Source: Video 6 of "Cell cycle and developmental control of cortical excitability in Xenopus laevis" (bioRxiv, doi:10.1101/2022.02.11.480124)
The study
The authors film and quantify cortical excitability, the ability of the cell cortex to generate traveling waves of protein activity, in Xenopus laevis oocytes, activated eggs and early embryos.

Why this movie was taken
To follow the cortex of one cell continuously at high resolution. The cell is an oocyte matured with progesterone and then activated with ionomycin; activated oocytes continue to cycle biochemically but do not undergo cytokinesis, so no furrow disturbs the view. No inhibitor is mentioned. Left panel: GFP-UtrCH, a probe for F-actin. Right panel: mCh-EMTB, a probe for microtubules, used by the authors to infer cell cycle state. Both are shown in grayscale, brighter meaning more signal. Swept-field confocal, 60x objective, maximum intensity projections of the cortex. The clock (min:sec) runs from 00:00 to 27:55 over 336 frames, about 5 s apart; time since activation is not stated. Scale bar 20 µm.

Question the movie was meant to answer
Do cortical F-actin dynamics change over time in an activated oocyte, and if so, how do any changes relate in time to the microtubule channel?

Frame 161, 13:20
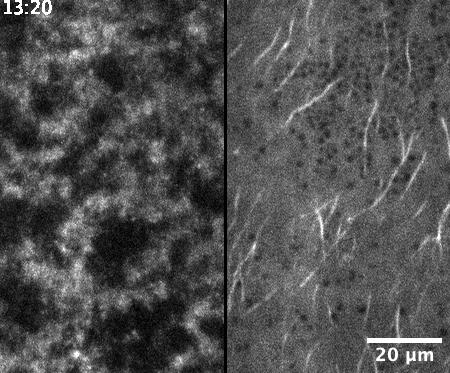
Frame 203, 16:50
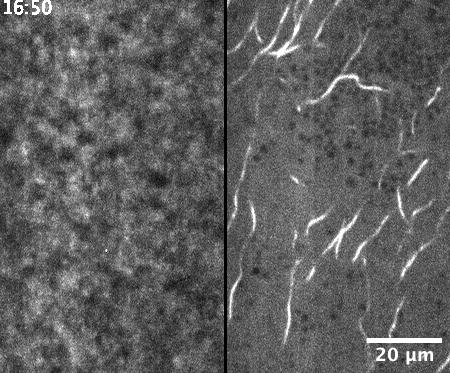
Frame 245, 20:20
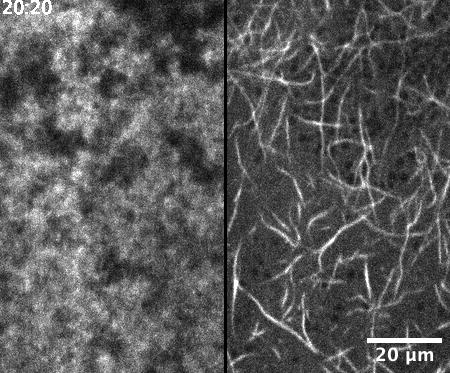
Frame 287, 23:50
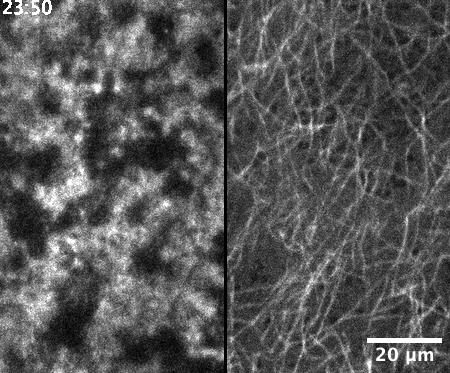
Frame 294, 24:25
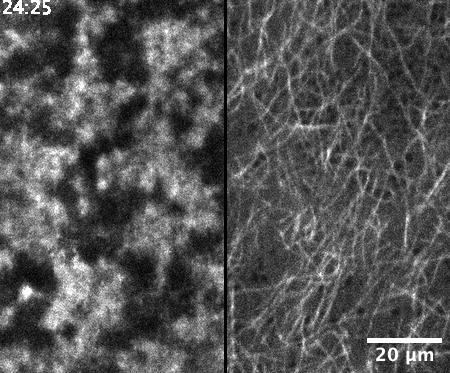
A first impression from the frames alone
The quiet M-phase cortex sits in an actin-filled state, and dynamics return as holes rather than bright pulses. When the swings fade (14:20-18:20), F-actin settles into a continuous mesh. The first large-scale events afterwards are local losses: isolated dark spots (for example upper left near 17:30 and 19:05), then several gaps by 19:55 and large ones by 20:40. An excitable medium waking from a low resting state would be expected to show bright pulses first. The pattern suggests instead that M phase holds the cortex at an intermediate or high actin steady state, and that recovery begins when negative feedback (perhaps RGA-3/4) can again pull actin down. Some of the mesh may be Rho-independent actin.

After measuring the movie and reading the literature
Mitotic frog cortex refills, brightens, then opens gaps
In one frog egg, late mitosis leaves a fairly even, still-filling actin mesh, as the source paper already plots; when waves return the whole field first brightens and large dark gaps follow about two minutes later, while local order is a tie.

This rests on one oocyte and one mitotic exit. The local order of dark and bright events, which the first reader's claim needs, could not be settled: with each frame's median removed it is a tie (91 of 198 sites bright-first, 107 dark-first; 98 and 97 with stricter limits), and simulations show a dark lead of about a minute could hide there. Seventy-four early hole sites had no unusual local peak beforehand, which favours that reader.

What is clearly seen is that the waves lose contrast midway through mitosis and the cortex that remains is not bare. F-actin fills the field as a fine mesh: troughs rise, peaks fall, and contrast is lowest near 17:35. The mesh still fluctuates by about 10%, ten times the expected noise, and half-decorrelates in about 15 s. Actin is also still accumulating until about 17:20, so 'steady state' is too strong. Nor is this M phase as a whole: actin is lowest shortly after mitotic entry at 10:30.

The first large-scale change afterwards is a gain, not a loss. Around the legend's mitotic exit (18:15) the field brightens by about 10% between 17:50 and 18:20, reaching about 16% at 19:55. Five per cent of the area is bright at 18:15 but dark only at 20:15; in absolute intensity bright comes first at 160 of 198 sites, CI 0.75-0.87. A common 4-SD cut gives a narrower 278 against 240. The microtubule channel does not share the rise. The brightening is field-wide and is not greater where holes later form (1.30 against 1.34), so I do not claim that each hole follows a local pulse.

Movie 7 is the same cell. Movie 8 repeats the low-contrast filled phase in four mitoses of two embryos, but its order of dark and bright events changes with embryo and normalisation.

The source paper plots the core: troughs rise to give minimum amplitude halfway through mitosis, occupancy reaches about 80%, and amplitude returns as peaks keep rising while troughs drop, over five mitoses of one oocyte. Figure 4E' shows fluorescence in an embryo climbing to a maximum before deep oscillations resume. Theory also has a dense non-wave actin state, for the furrow.

RGA-3/4 feedback and Rho-independent actin are untested here, since only UtrCH and EMTB are imaged. What remains is modest: waves restart from an actin-rich base, already visible in the paper, and the local order is open.

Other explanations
1. First reader: high-actin steady state, recovery begins when negative feedback pulls actin down (about 15%). For: filled mesh, negative skew, early relative holes without a local peak (74 sites). Against: early M phase has the lowest actin; actin still rises through the quiet phase (75 at 14:20 to about 96 at 17:20); absolute brightening precedes large holes by about 2 min. Mechanism untested. 2. Focus, gain or probe artefact making the 18:05 brightening (about 5%). For: it is field-wide and pulsed, and not specific to future hole sites. Against: absent from EMTB; uneven, upper four 44-pixel bands +11 to +17 but lower four +4 to +11 between frames 216 and 221; S4 peaks also rise late in mitosis. 3. Rho-independent actin contributes to the mesh: cannot be tested here, no probability evidence; not exclusive of the others.

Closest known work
Nearest is the source preprint (opened): same filled state, peak rise and trough fall. Journal version PMC9635278 could not be opened. PMC4905281 Goryachev 2016 (opened): modelled stable high-Rho, dense-F-actin state replacing excitability at high Ect2; same, dense actin without waves; differs, static furrow rather than whole late-mitotic cortex. PMC9206115 Michaud 2022 (passages opened): RGA-3/4 trails Rho waves as negative feedback; no ordering at M-phase exit in the passages seen. PMC4359025 (isotropic mitotic cortex, epithelium): abstract only. Six searches found nothing on holes-first recovery. Left as new: only the unresolved local order.

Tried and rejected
Withdrawn: that holes specifically follow local brightening. The 1.32x against 1.13x comparison used unequal windows; with equal 90-s windows hole sites (1.30) do not exceed time-matched non-hole sites (1.34). Went against my reading: symmetric SD thresholds on median-removed data give 343 dark-first against 174, though biased by the skewed base; ratio data at the 0.5% threshold show dark area leading by 2-9 frames at 1-5% area, reversed at 0.1% for 1-2% area; first 4-SD dark event 17:10, first bright 18:05, but first 5-SD bright 19:10, dark 19:55; early relative holes lack a prior peak. Movie 7 as repeat: same cell, rotated, 12-frame offset, correlation 0.78. Movie 8: control absolute dark/bright-first 192/184, 243/135, 250/94 (signal declines over the movie, which favours dark), median-removed 156/230, 157/231, 141/201; cycloheximide embryo 65/228 absolute, 198/95 median-removed. Defocus spots: UtrCH-EMTB background correlation 0.38 at 17:10, 0.00-0.13 later, so the earliest spot may be partly optical.

